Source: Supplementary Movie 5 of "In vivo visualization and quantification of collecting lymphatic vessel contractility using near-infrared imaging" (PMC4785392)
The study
The authors surgically expose the collecting lymphatic vessel under the flank skin of anaesthetised mice, infuse a near-infrared tracer into the inguinal lymph node, and film the vessel to measure its diameter, its fluorescence and its contractions, including during topical drug treatment.

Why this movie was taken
It is the vehicle control for tests of prostaglandin F2α, a known contractile agonist. The bright band is the flank collecting vessel filled with the tracer P20D680 (white; the signal comes from tracer inside the vessel, so it shows the inner space, not the wall). At 2 min on the printed clock, 40 µL of 0.1% DMSO, without drug, is put on the vessel. Single near-infrared view at 63× magnification, acquired at 2.5 frames/s for about 8 min and played at 30× normal speed. Scale bar 200 µm. The mouse strain is not stated for this movie.

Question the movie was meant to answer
How do the vessel's width, brightness and contractions compare before and after the vehicle is added at 2 min?

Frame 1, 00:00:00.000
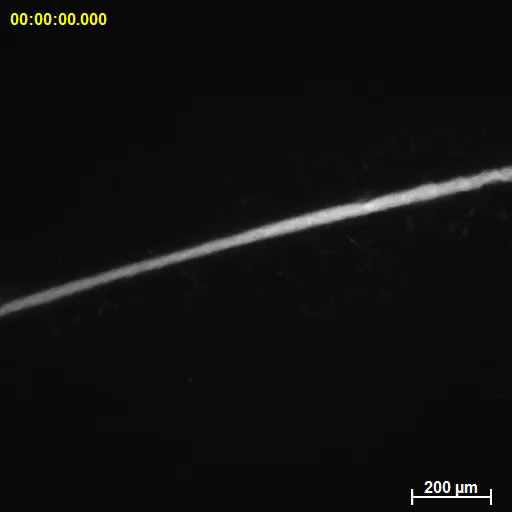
The flank collecting lymphatic carries lymph from the inguinal toward the axillary node, and the tracer P20D680 infused into the inguinal node marks its lumen. In vessels of this kind, an endothelial tube is wrapped in lymphatic muscle cells, which depolarise spontaneously, admit calcium and shorten in waves conducted through gap junctions. Paired endothelial leaflets form one-way valves, so each squeeze ejects lymph forward and each relaxation lets the segment refill. Stretch and wall tone set the pace, and endothelial nitric oxide tends to relax the muscle. The wall, muscle and valves are unlabelled here; their action must be read from lumen width and tracer brightness.

The experiment will ask whether 0.1% DMSO, or simply wetting the vessel, alters this pumping, so that a later prostaglandin F2α effect can be credited to the drug.

At this pre-vehicle moment the lumen is continuously filled, about 25–35 µm across, slimmer and dimmer along one half. That gradient could reflect stronger contraction there, a smaller calibre or a thinner or more dilute column of tracer. A bright oblique notch in the wider half is a useful landmark, but no widened sinus or V-shaped leaflet pair marks it as a valve; a rounded body lying on the vessel and bending its light is at least as likely. Little tracer lies outside, so the wall is retaining it. One frame cannot show the contraction phase.

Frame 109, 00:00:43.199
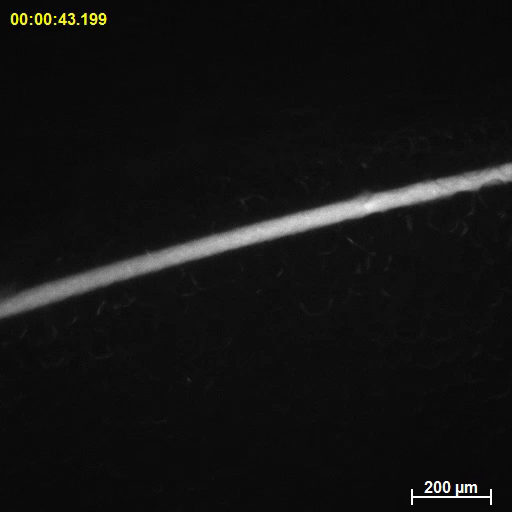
The lymphatic muscle is pumping spontaneously before any vehicle arrives. The slim half of the lumen opens from about 25 µm to about 45 µm within the first 8 s and reaches 50 µm by 14 s. It then snaps shut at about 16 s, refills, and snaps shut again at about 29–30 s before refilling to 50 µm by 42 s. At this frame it has just begun to narrow, so a third systole is starting. Intervals of about 14 s fit phasic contraction, probably driven by calcium spikes spreading between coupled muscle cells, rather than steady dilation. The opening frame therefore caught the vessel near full contraction, which explains its slimness.

Brightness does not follow calibre. Lymph in this half is dim through most of filling, although a deeper lumen should hold more tracer, and it flares briefly as each systole starts. Tracer-poor lymph probably enters during refilling, and richer lymph is pushed in or through around the start of the squeeze. The oblique notch stays in place through these cycles. The segment beyond it changes calibre less, from about 42 to 31 µm, so contraction depth is uneven along the vessel.

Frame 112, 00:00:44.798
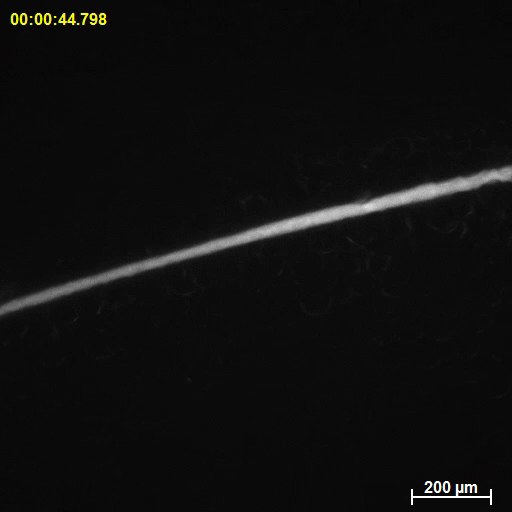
The lymphatic muscle drives a fast systole. The slim half of the lumen falls from about 44–50 µm to about 25 µm within 1.6 s, with most of that closure in the first 0.8 s. If the lumen stays round, this segment expels roughly 70% of its local volume. Such speed fits an action potential and calcium influx spreading between coupled muscle cells, although neither is visible here.

Narrowing starts along the whole visible vessel at nearly the same time. What differs is the finish: the slim half is almost fully closed after 0.8 s, while the lumen nearer the notch, and beyond it, keeps narrowing for about another second and closes less. This does not show a wave direction. In other mouse lymphatics contraction waves run at about 8–10 mm/s (PMC7600536), which would cross this view in less than 0.2 s. Lymph squeezed through the later-closing stretch, or weaker muscle there, could slow its closure.

The slim half dims as it thins, as expected from a shallower tracer column.

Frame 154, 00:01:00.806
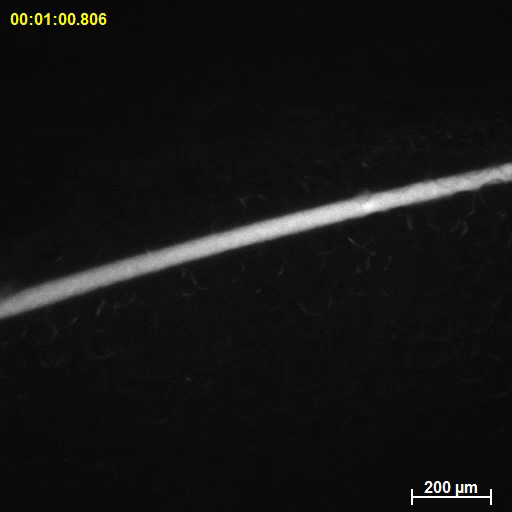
The lymphatic muscle relaxes and the vessel refills, far more slowly than it contracted. The slim half stays near 25 µm until about 47 s, opens mostly between 47 and 52 s, then creeps from about 45 to 50 µm by 60 s. The segment beyond the notch reopens too, but by less. Calcium clearance probably lets the muscle lengthen, while wall recoil and inflow pressure expand the lumen.

Lymph dims along the whole vessel as it widens, proportionally most at the slim half's far end, so tracer-poor lymph probably enters; these frames do not show from which end. From about 57 s the slim half brightens by more than a third while widening only a micrometre or two. Richer lymph is arriving, and the slight stretch suggests that it is pushed in under pressure, perhaps by a neighbouring segment contracting out of view. Brightness therefore tracks both tracer concentration and lumen depth, making width the safer measure of contraction before vehicle arrives. No other contraction occurs between about 45 and 60 s, but the lumen is just starting to narrow again at this last moment.

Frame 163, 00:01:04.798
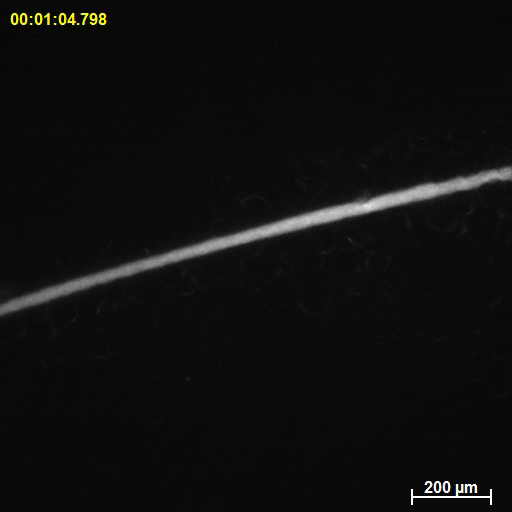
The lymphatic muscle fires another systole, about 17.7 s after the last, so this beat too belongs to the pre-vehicle rhythm. The slim half falls from nearly 50 µm to about 28 µm, mostly within the first 1.6 s. The stretch nearer the notch starts to narrow at nearly the same time but finishes later, slimming to roughly 32–34 µm by the end of the interval.

The repeated pattern is an almost simultaneous start with slower, shallower closure toward the notch. Lymph passing through could hold that stretch open, or its muscle may be weaker; conduction is probably too fast to follow here.

Tracer brightness rises along the whole vessel in the first second, although the lumen is narrowing, so rich lymph is still being delivered as the muscle begins to shorten. It then falls everywhere and keeps falling at almost constant width. Either the rich lymph is being replaced by poorer lymph before any clear reopening, or the column keeps thinning in depth without changing its outline.

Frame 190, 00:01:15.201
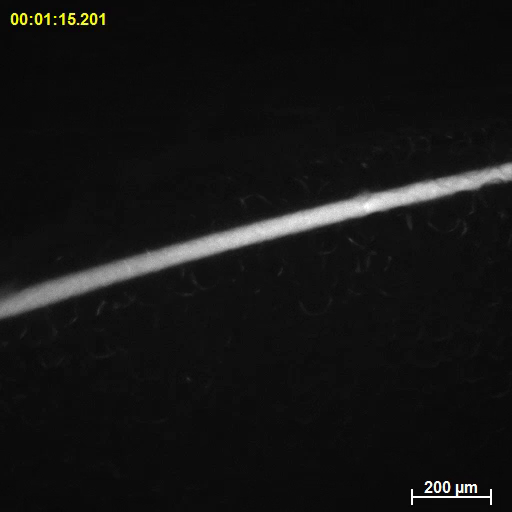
The lymphatic muscle relaxes and the vessel refills after another clearly followed beat. The slim half widens from about 28 µm to roughly 45 µm, mostly between 65 and 70 s, then creeps to near 50 µm, presumably as calcium falls and inflow pressure stretches the wall. The segment beyond the notch gains less.

The whole lumen dims as it widens and stays dim until about 74 s, so tracer-poor lymph probably fills it. It then brightens along its entire visible length within 1.6 s, by about 40% at the far end, while widening by 1–2 µm. Rich lymph therefore arrives late, as a pulse rather than by slow mixing, and the small stretch suggests that it is pushed in.

In both recent cycles the rich pulse comes 1–3 s before the next squeeze, so tracer delivery seems tied to the coming beat. A neighbouring segment out of view might deliver it by contracting first. The pre-vehicle baseline is thus rhythmic in both width and brightness.

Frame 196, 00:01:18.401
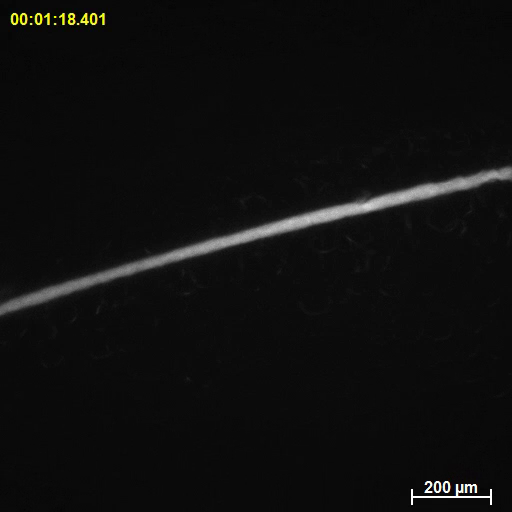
The lymphatic muscle fires the next systole, 14.5 s after the last; with the preceding interval of 17.7 s, this gives a pre-vehicle rate near four beats per minute with natural variation.

The slim half again closes from nearly 50 µm to about 28 µm, mostly within 1.6 s. Shortening begins at almost the same moment along the view, while the stretch nearer the notch closes more slowly and less. Lymph moving through that stretch, or weaker muscle, remains enough to explain the difference.

The lymph brightens along the whole vessel in the first 0.8 s even though the lumen is narrowing, so the rich pulse that began about a second earlier is still arriving. The vessel then dims as its column thins. The lumen had widened by 1–2 µm as that pulse came in, so pressure or stretch from the pulse could help trigger the beat. The delay from pulse to squeeze varies, from about 3 s last time to 1 s now, so spontaneous pacemaking probably still sets the timing.

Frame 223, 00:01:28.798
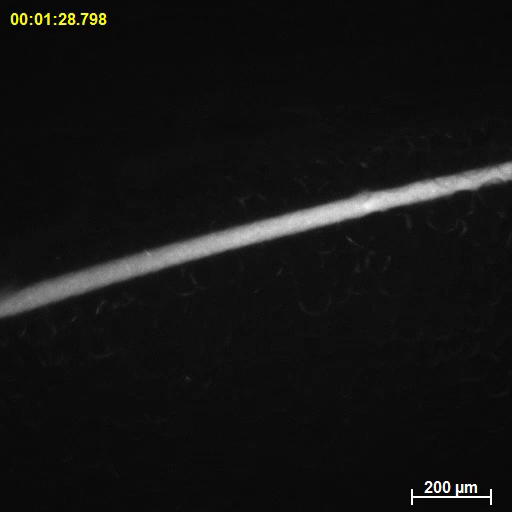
The lymphatic muscle relaxes and the vessel refills, still before vehicle. The slim half widens from about 28 µm to roughly 45 µm, mostly between 78 and 83 s, then creeps to about 50 µm. Probably calcium has fallen and inflow pressure now stretches the slackened wall. The segment beyond the notch gains less.

The vessel dims along its length as it widens, and the far end of the slim half stays dimmest. This again fits filling with tracer-poor lymph, though the frames do not show it entering from a particular end.

From about 87 s brightness recovers along the whole vessel while the lumen stretches by a further 2 µm or so. This is the same late arrival of richer lymph as before the last two beats, here building more gradually. No systole has started by 88.8 s, about 13 s after the last, but the lumen is now full, slightly stretched and brightening, the state that has preceded each recent beat.

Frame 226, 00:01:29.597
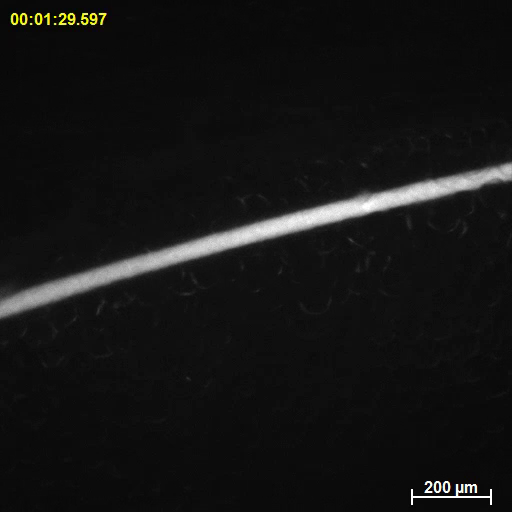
The lymphatic muscle begins the next systole, about 14 s after the last one and still before vehicle, so the near four-beats-per-minute rhythm holds. The slim half narrows modestly, from about 50 µm to 42–45 µm, and the lumen tightens slightly toward and beyond the notch. Every visible stretch has started to shorten within the same 0.8 s, so activation has spread along the muscle too fast to follow, while shortening is still incomplete.

The vessel brightens along its whole length as it narrows, by more than a third in the dim far portion. Narrowing a round lumen would normally dim it, so tracer-rich lymph has probably been driven in, perhaps by an upstream segment contracting out of view. A flattened lumen becoming rounder and deeper could contribute. The rich pulse thus overlaps the start of contraction, as in the previous two beats.

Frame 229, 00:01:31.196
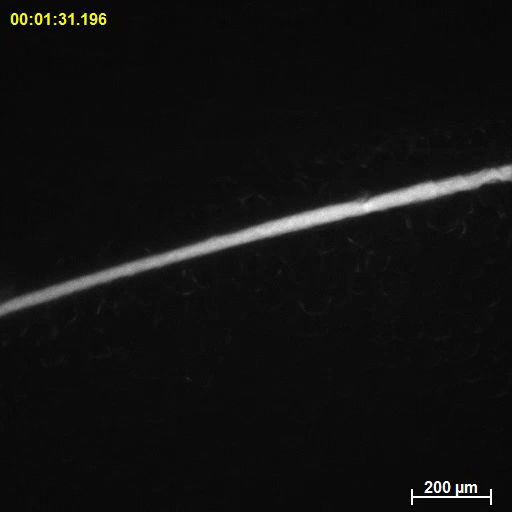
The lymphatic muscle completes the fast part of this systole. The slim half closes from about 44 µm to just under 30 µm, a little more than half of it in the first 0.8 s. The stretch nearer the notch slims gradually to roughly 36–38 µm. Since all stretches began narrowing together, the difference is in the depth and speed of closure rather than in a visible wave. Lymph passing through the later-closing stretch, or weaker muscle there, would explain it.

The lumen narrows only slightly beyond the notch. Brightness falls along the whole vessel as its column thins, least near the notch, where the lumen is still wide. This remains pre-vehicle pumping, with timing and pattern well conserved.

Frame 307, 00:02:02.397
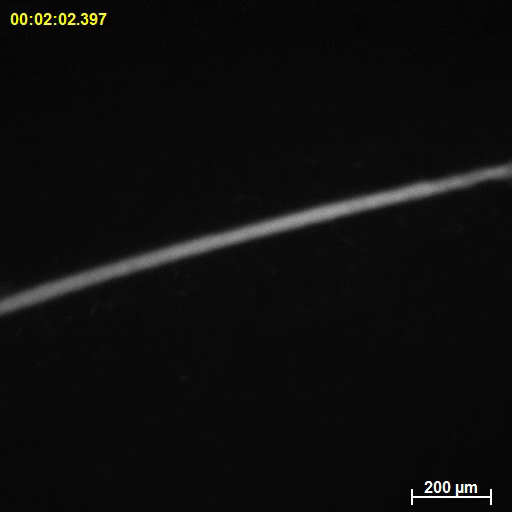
The lymphatic muscle relaxes, fires again and refills, then contracts once more, holding its rhythm up to vehicle addition. The slim half reopens to about 50 µm by 102 s, snaps shut at about 105 s to 25 µm, and is wide again at 48 µm by 117 s. It snaps shut a further time at about 118 s. Those intervals, about 14.8 and 13.3 s, match the earlier ones, so pacemaking is unchanged. Lymph is again dim during refilling and the far end dimmest.

This last systole is important because it began about 2 s before the liquid arrived: the slim half is already down to 28–29 µm at 119–120 s, while the view is still sharp. The narrow lumen seen just after 2 min is therefore the trough of an ordinary beat, now starting to reopen, and not constriction caused by the vehicle or by wetting. The added liquid blurs the view from 120.8 s, which broadens the lumen's outline and dims it, so the dimming cannot be read as tracer loss, nor exact width as tone.

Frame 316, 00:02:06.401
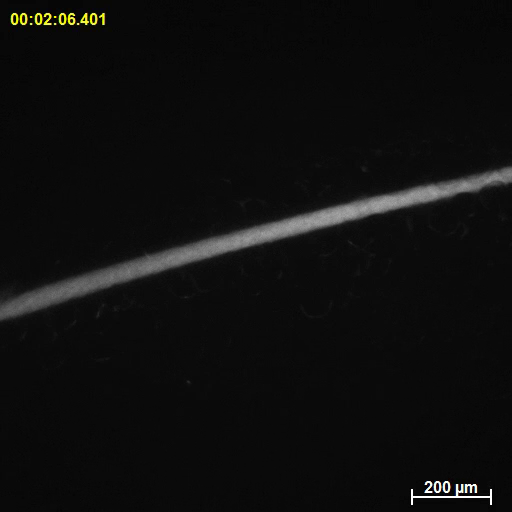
The vessel reopens within seconds of the vehicle, so neither 0.1% DMSO nor wetting has held the lymphatic muscle in constriction. The slim half widens to about 45 µm by the end of the interval, on the usual course of refilling after the beat that began near 118 s. The segment beyond the notch is slower, at about 36 µm. Widths at about 124 s are inflated by blur; those from 125.6 s on are reliable.

The bright oblique notch has not returned although focus has, and the pinch beside it has gone too. A valve would not vanish on wetting, so the notch was probably light bent by a rounded body lying on the formerly drier vessel. The lumen edge now shows fine irregularity, which the change of surface or focus probably revealed.

The slim half is still dimmer despite being open, consistent with tracer-poor filling. No new systole is seen, so post-vehicle rate and depth of contraction remain untested.

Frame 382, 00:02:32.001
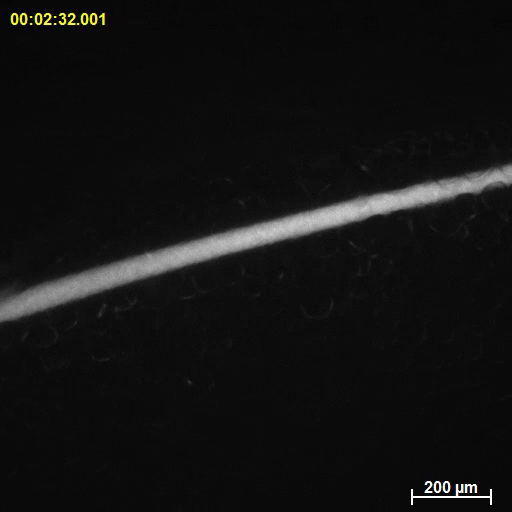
The lymphatic muscle keeps its phasic pumping after the vehicle, but its first beat is late and shallow. The lumen fills for longer than in any earlier cycle and snaps shut at about 138 s, 20 s after the last beat, against 13–18 s before. The far end then falls only from about 54 µm to 40 µm, where earlier beats went from 50 to 25–28 µm; nearer the notch it falls from 48 to 44 µm and beyond it from 44 to 40 µm. If the lumen is round, the far end expels roughly 45% of its local volume instead of about 70%. The edges are as sharp as before vehicle, so blur does not explain this. The muscle is excitable and relaxes, yet holds less tone or meets more filling.

From about 134 s, before that squeeze, richer lymph floods the whole vessel and stretches it by 3–4 µm. Greater filling could itself weaken shortening, as raised pressure does in other lymphatics (PMC7600536); cooling, wetting or DMSO could also contribute. By 152 s the lumen is full again at 56 µm and brightening, as before a beat. The scalloped edge persists; rounded outlines alongside are probably adipocytes.

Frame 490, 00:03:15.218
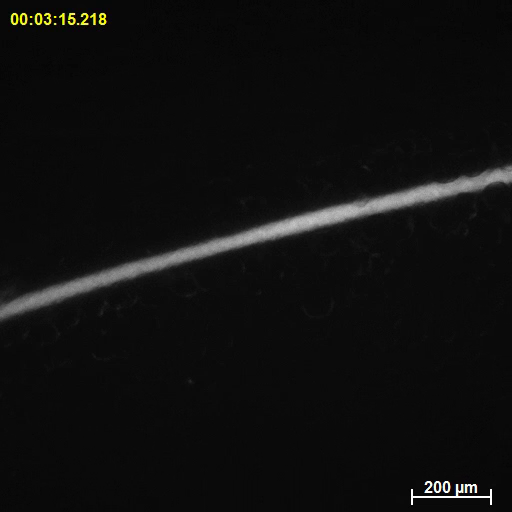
The lymphatic muscle keeps firing after the vehicle at the baseline pace: it closes at about 153, 167, 180 and 193 s, 13–15 s apart. The single 20 s pause around vehicle addition was therefore not the start of a slower rhythm.

The beats remain shallower than before. The far end opens to 54–59 µm, above its former 50 µm, and narrows to about 43 µm at 154 s, then to 36–38 µm in the next three beats, still short of the former 25–28 µm. Local expulsion recovers from roughly 40% to 55%, against about 70% at baseline. The same scale applies throughout and the image has not been magnified by the liquid, so the wider lumen is real: resting tone has probably fallen, filling pressure has risen, or both. The stretch toward the notch narrows even less, to about 38–44 µm.

The lymph again dims during refilling and flares around each systole. It is brighter at the far end than before vehicle, so richer lymph is now reaching that end.

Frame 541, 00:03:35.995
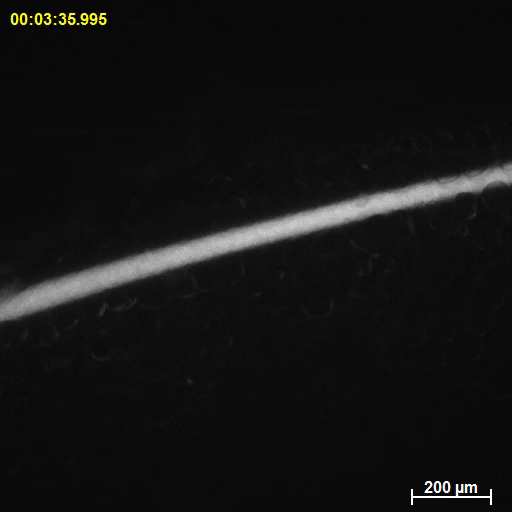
The lymphatic muscle relaxes, fires another systole at about 204–205 s and refills again, so phasic pumping persists more than 90 s after vehicle. The far end opens from 36 µm at 195 s to about 53 µm by 199 s, stays near 55 µm, falls to 39 µm at 206 s and is back at 57 µm now. The beat follows the last by 11.6 s, the shortest interval so far. One short cycle does not show that 0.1% DMSO speeds pacemaking, and it has a possible local cause.

In this cycle the rich lymph arrived early, brightening the whole vessel at about 198–199 s while it was still refilling and speeding its reopening. Early filling may have stretched the muscle and brought its next spike forward, although this is a single instance. In the following refill the usual order returns: the lumen is dim while wide at 213 s, then brightens by 216 s as it stretches a further 4–5 µm.

The far end closes further than the stretch toward the notch, as before, and relaxed calibre recovers fully, without sustained constriction.

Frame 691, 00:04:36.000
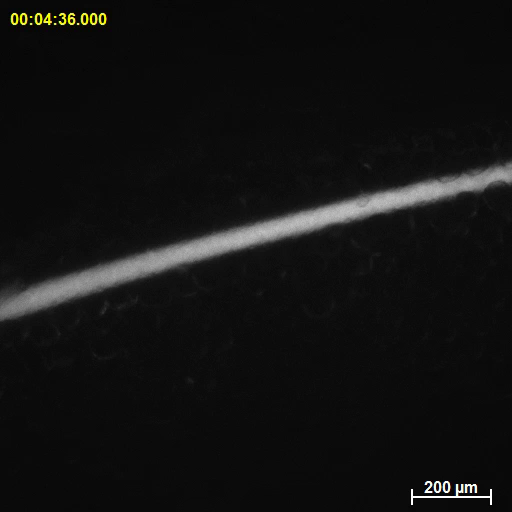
The lymphatic muscle keeps pumping more than two minutes after the vehicle, without lasting constriction or loss of relaxation. It closes at about 219, 235, 250 and 264 s, 14–15 s apart, so the single short cycle before did not become a faster rhythm. The lumen is full again now, and the next beat is due within about a second.

The far end opens to about 55–60 µm and narrows to about 38–42 µm, still wider at both extremes than before vehicle. It is widest before the beats at 219 and 235 s, when especially bright lymph stretches the whole vessel. Those two beats close least, to about 41–42 µm, which fits extra filling limiting shortening. Toward and beyond the notch the lumen narrows much less, from 48–53 to 40–44 µm and by only a few micrometres in some beats.

Lymph still dims during each refill and brightens around each systole, so dim moments are phases of filling rather than progressive tracer loss.

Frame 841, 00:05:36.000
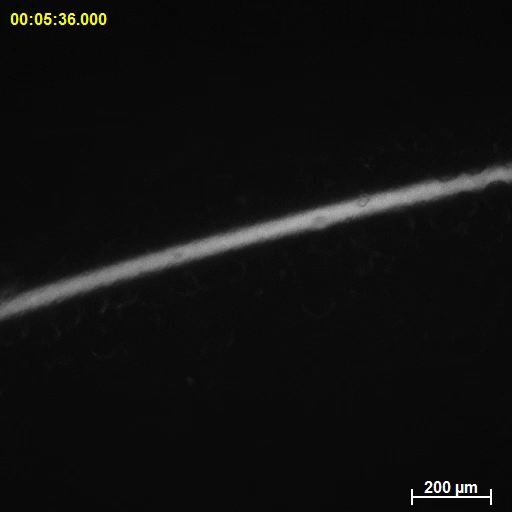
The lymphatic muscle is still cycling between contraction and filling more than three minutes after the vehicle. It closes at about 277, 290, 305, 319 and 333 s, 13–15 s apart, the same pace as before vehicle. The far lumen opens to about 55–57 µm and narrows to 37–40 µm each time, so relaxation is full but contraction remains shallower than at baseline. The slim, dim states at 296 s and now are early refilling after beats at 290 and 333 s.

Lymph toward the notch is bright in a wider lumen during the 305 s beat, where closure is again shallow. Lymph is dim in each refill and bright around each systole, so the present dimness is a phase of the cycle.

A small ring-shaped shadow stays where the notch used to be, supporting an overlying rounded body there rather than a valve. Two fainter shadows have appeared at the vessel's lower edge and moved inward by roughly 15 µm, partly outside the lumen and unaffected by filling and emptying. They probably lie in the fluid over the vessel rather than in the lymph.

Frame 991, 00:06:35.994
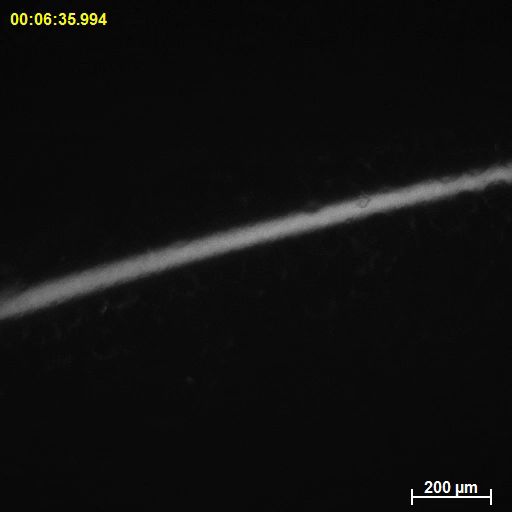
The lymphatic muscle is still contracting and relaxing more than four minutes after the vehicle. It closes at about 347, 359, 373 and 388 s, 12–15 s apart, which is still the baseline pace. The far lumen reaches 54–57 µm before each beat and narrows to 37–40 µm, so relaxation restores full calibre while closure stays short of the pre-vehicle 25–28 µm.

Toward the notch the lumen now closes to about 37–43 µm, approaching the far end's depth in the later beats. The far-end excess in contraction is therefore smaller than before, mostly because the far end closes less.

Lymph is dim at 356 s and again now, in refilling after the beats at 347 and 388 s. It recovers before each following beat, so tracer is not lost suddenly, although brightness drifts down slightly as the view also softens.

The two drifting shadows have moved together across the lumen's outline and past its opposite edge, roughly 35–40 µm, while the ring stays put. They crossed the wall's outline freely, so they are material in the fluid above the vessel and not cells in the lymph.

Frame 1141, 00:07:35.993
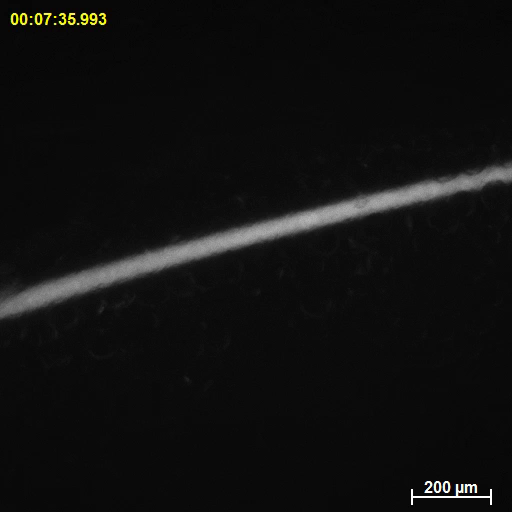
The lymphatic muscle is still pumping more than five minutes after the vehicle, with full relaxation between contractions. It closes at about 407, 421, 436 and 450 s. The first follows a long interval of nearly 19 s, during which the lumen stayed full and bright for several seconds; the rest are 14–15 s apart, so the rhythm varies from beat to beat but has not slowed lastingly.

The beat after the long pause is the deepest since vehicle: the far lumen falls from 56 to about 34 µm, and the stretch toward the notch to about 36 µm. A longer rest may have let the muscle recover more fully. The others close to 35–38 µm, so contraction depth has recovered part of the way, but not to the former 25–28 µm.

Lymph is brightest at the start of each squeeze and unusually dim in the refill around 416 s, then bright again by the next beat, so tracer delivery varies between cycles. Overall, 0.1% DMSO causes no arrest, lasting constriction or sustained change of pace.

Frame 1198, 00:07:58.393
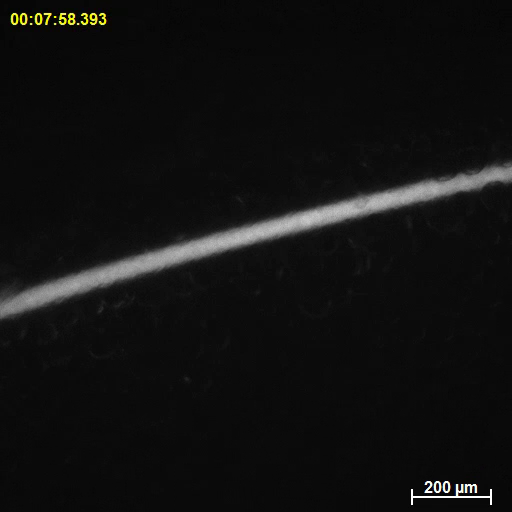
The lymphatic muscle completes two further systoles, so strong phasic pumping persists nearly six minutes after the vehicle. The far end is open at about 54 µm at 460 s, closes at 462 s to about 38 µm, refills to 53 µm by 473 s, closes at 474 s to about 36 µm and is now mostly refilled at 46 µm. Toward the notch the lumen falls to about 38 µm in both beats, starting at nearly the same moment as the far end and closing less.

The two beats come 12 s apart, as did the last beat before them. These are at the quick edge of the range, but the average over the whole post-vehicle period is about 14 s, against 14.6 s before it, so no sustained speeding is established.

Lymph is dim during the first refill but bright during this one, so tracer supply varies from beat to beat. Altogether, the rhythm and full reopening survive 0.1% DMSO. The vessel rests wider, at about 54 rather than 50 µm, and closes less, to about 36–38 rather than 25–28 µm, so the quantity changed since vehicle is contraction depth rather than rate.

